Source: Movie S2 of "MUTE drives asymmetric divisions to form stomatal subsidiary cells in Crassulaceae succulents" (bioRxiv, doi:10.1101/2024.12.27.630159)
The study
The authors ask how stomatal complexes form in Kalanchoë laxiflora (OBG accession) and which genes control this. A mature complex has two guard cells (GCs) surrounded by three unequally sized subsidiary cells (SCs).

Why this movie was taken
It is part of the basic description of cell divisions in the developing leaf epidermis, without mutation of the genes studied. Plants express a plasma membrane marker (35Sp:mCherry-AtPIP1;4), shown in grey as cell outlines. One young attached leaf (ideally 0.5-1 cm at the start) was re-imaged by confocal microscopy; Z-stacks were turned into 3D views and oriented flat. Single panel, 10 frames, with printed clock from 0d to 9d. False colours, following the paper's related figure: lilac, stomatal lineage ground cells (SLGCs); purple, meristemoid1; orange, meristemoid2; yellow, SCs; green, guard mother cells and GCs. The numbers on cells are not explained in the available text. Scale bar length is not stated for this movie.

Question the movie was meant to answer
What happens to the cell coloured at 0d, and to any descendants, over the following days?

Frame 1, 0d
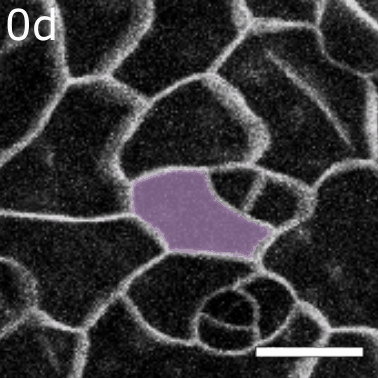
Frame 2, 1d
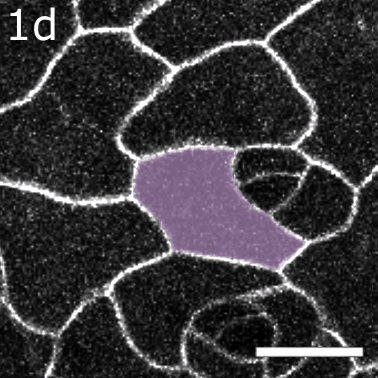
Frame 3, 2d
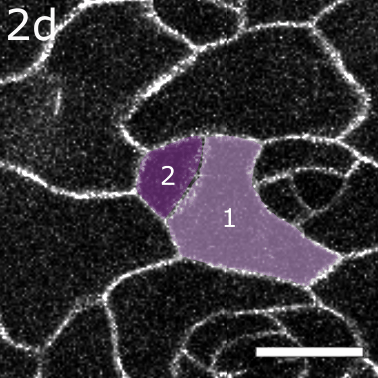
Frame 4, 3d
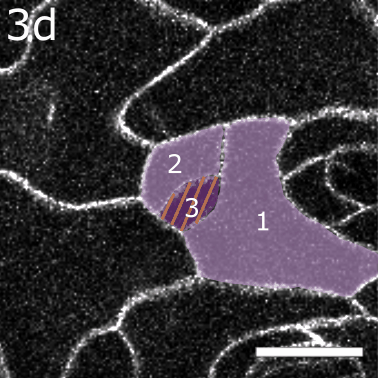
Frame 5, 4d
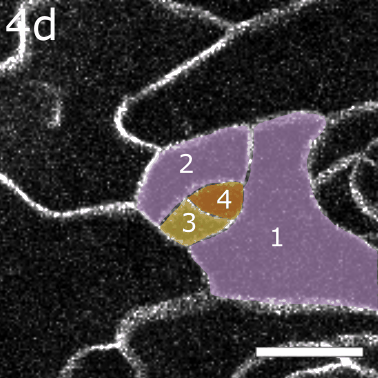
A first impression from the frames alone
Two adjoining lineages seem to spiral inward with the same handedness, and may be related by descent. Seen in frames: in the tracked lineage the successive outer sisters 1, 2, 3, 4 and 5 sit counterclockwise around the inner cell as displayed, with steps very roughly a third of a turn or a little more. In the neighbouring complex, the undivided sister away from the tracked cell (0d), the upper sister (1d) and the sister facing the tracked cell (2d) also follow counterclockwise. The concave wall of the tracked SLGC fits the position just before these in that sequence. Inference: the tracked SLGC could be an earlier outer sister of that complex, so handedness may be inherited or shared locally. In Arabidopsis, amplifying divisions commonly spiral inward, so the spiral is not itself new. The earlier notes describe the opposite direction in the companion lineage, which argues against one fixed handedness for the tissue.

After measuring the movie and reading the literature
Neighbouring stomata need not spiral the same way
Two adjoining developing stomata in this Kalanchoë leaf spiral inward in the same direction, but another complex beside them appears to spiral the opposite way and both directions occur in the paper, so this single match is what a coin toss could give.

The decisive tests of this idea, comparing many related with unrelated pairs and filming the mother cell's division, could not be run: the movie holds one probable kin pair and starts too late.

In Kalanchoë, a stomatal precursor divides unequally several times, each time leaving an outer sister and keeping a small inner cell. The finding is that two adjoining precursors in Movie S2 turn the same way and may be kin, so the direction might be inherited.

The geometry holds. In the tracked lineage the outer sisters lie at 322, 105, 219, 358 and 142 degrees, four counterclockwise steps. In the complex in the concave side of cell 1, they lie at 338, 92 and 200 degrees, also counterclockwise. Cell 1 fits as that complex's preceding outer sister. Some centres were placed by hand because segmentation leaked around labels, and the tracked lineage is the least robust (all signs kept in 71% of simulated draws), although its numbered cells can be followed by eye.

Kinship is plausible. The authors colour the starting cell as a stomatal lineage ground cell and describe a spacing division. The wall between cell 1 and the neighbouring pair meets the upper outer wall as a T, but its lower junction is ambiguous or Y-like.

Shared handedness is where the case weakens. A third complex, at the bottom of the same field, has its outer cell against cell 1. Its cells read clockwise, with steps of -119 and -118 degrees. Viewing side cannot explain that, since it is the same image. However, only its third cell's division was watched; the order of the first two comes from one wall ending on another, and the reverse order would reverse the hand. On this reading, 1 of 2 adjoining complexes matches. Movie S1 is clockwise (hand-placed centres). The authors' own numbers in Fig. 2, stages 5-8, read counterclockwise in 8 of 12 panels and clockwise in 4 (by eye, selected panels). That lean cannot be told from equality at this size. One field in Fig. S6A tentatively shows both hands.

What is seen: all four lineages scored turn one way, and both directions occur. What is untested: what sets the direction, when, and whether relatives copy each other. With two possible directions, a single pair agrees half the time by chance; about 23 pairs would be needed to detect a 75% match.

The nearest paper opened is the published version of the source, which reports the Fibonacci spiral and the spacing division. I found no statement about handedness there or in related papers searched; Cheng and Raissig 2023 and the Begonia study were not read. What is real is in the source paper; what would be new is not supported.

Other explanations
1. Hand inherited or shared between sister lineages. For: 1 of 1 probable kin pair matches; cell 1 fits as the neighbour's preceding outer cell (+138 deg); the authors call it an SLGC. Against: n = 1 with chance 1/2; wall-junction test mixed; mother division not imaged. About 12%.
2. Hand shared by all nearby complexes. Against: the bottom complex reads clockwise and Fig. S6A looks mixed; both depend on wall-order readings. About 5%.
3. Hand fixed for the species. Against: 8 versus 4 in Fig. 2 and opposite hands in the two movies. About 2%, since viewing side is unconfirmed.
4. Artefact of mirroring, drift or labelling. A mirror flips both lineages together and leaves the match; the neighbour is an unlabelled raw outline. About 1%.
Separate question, kinship of cell 1 and the neighbouring complex: about 75% likely, inferred from geometry and the SLGC label.

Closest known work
Nearest opened: PMC13015906 (passages read), the published version of the source. Same: spiralling Fibonacci divisions and SLGC spacing divisions. Different: no comparison of hand between lineages in the passages found. Left as new: only a by-eye remark that both hands occur, which its figures already display, and an untested kin question.
PMC7343895 (passages read): Kalanchoë has anisocytic and spiral (helicocytic) complexes; no comparison of hand found.
PMC6068134 (searched): K. laxiflora stomata; no match for the search words.
PMC10328556, PMC8512303, PMC10881030 (Arabidopsis) and PMC8040647 (Callitriche): searched, no match.
PMC6215052 (Begonia) could not be opened. Cheng and Raissig 2023, cited for the Fibonacci pattern, was not read. PMC10095900 (phyllotactic handedness in calatheas): abstract only, another organ.

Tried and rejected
Watershed on coloured frames leaked at labels; those centres were replaced by colour-region or hand-placed ones. The junction test for sisterhood was mixed. The neighbour's next division (faint wall at 3d) was not scored because the frame edge cuts it. Several Fig. S6A complexes were too faint to order. The kin-versus-unrelated comparison could not be run: one kin pair only, and no frames before 0d. Searches found no study of stomatal-spiral handedness, but cover open titles and abstracts only.

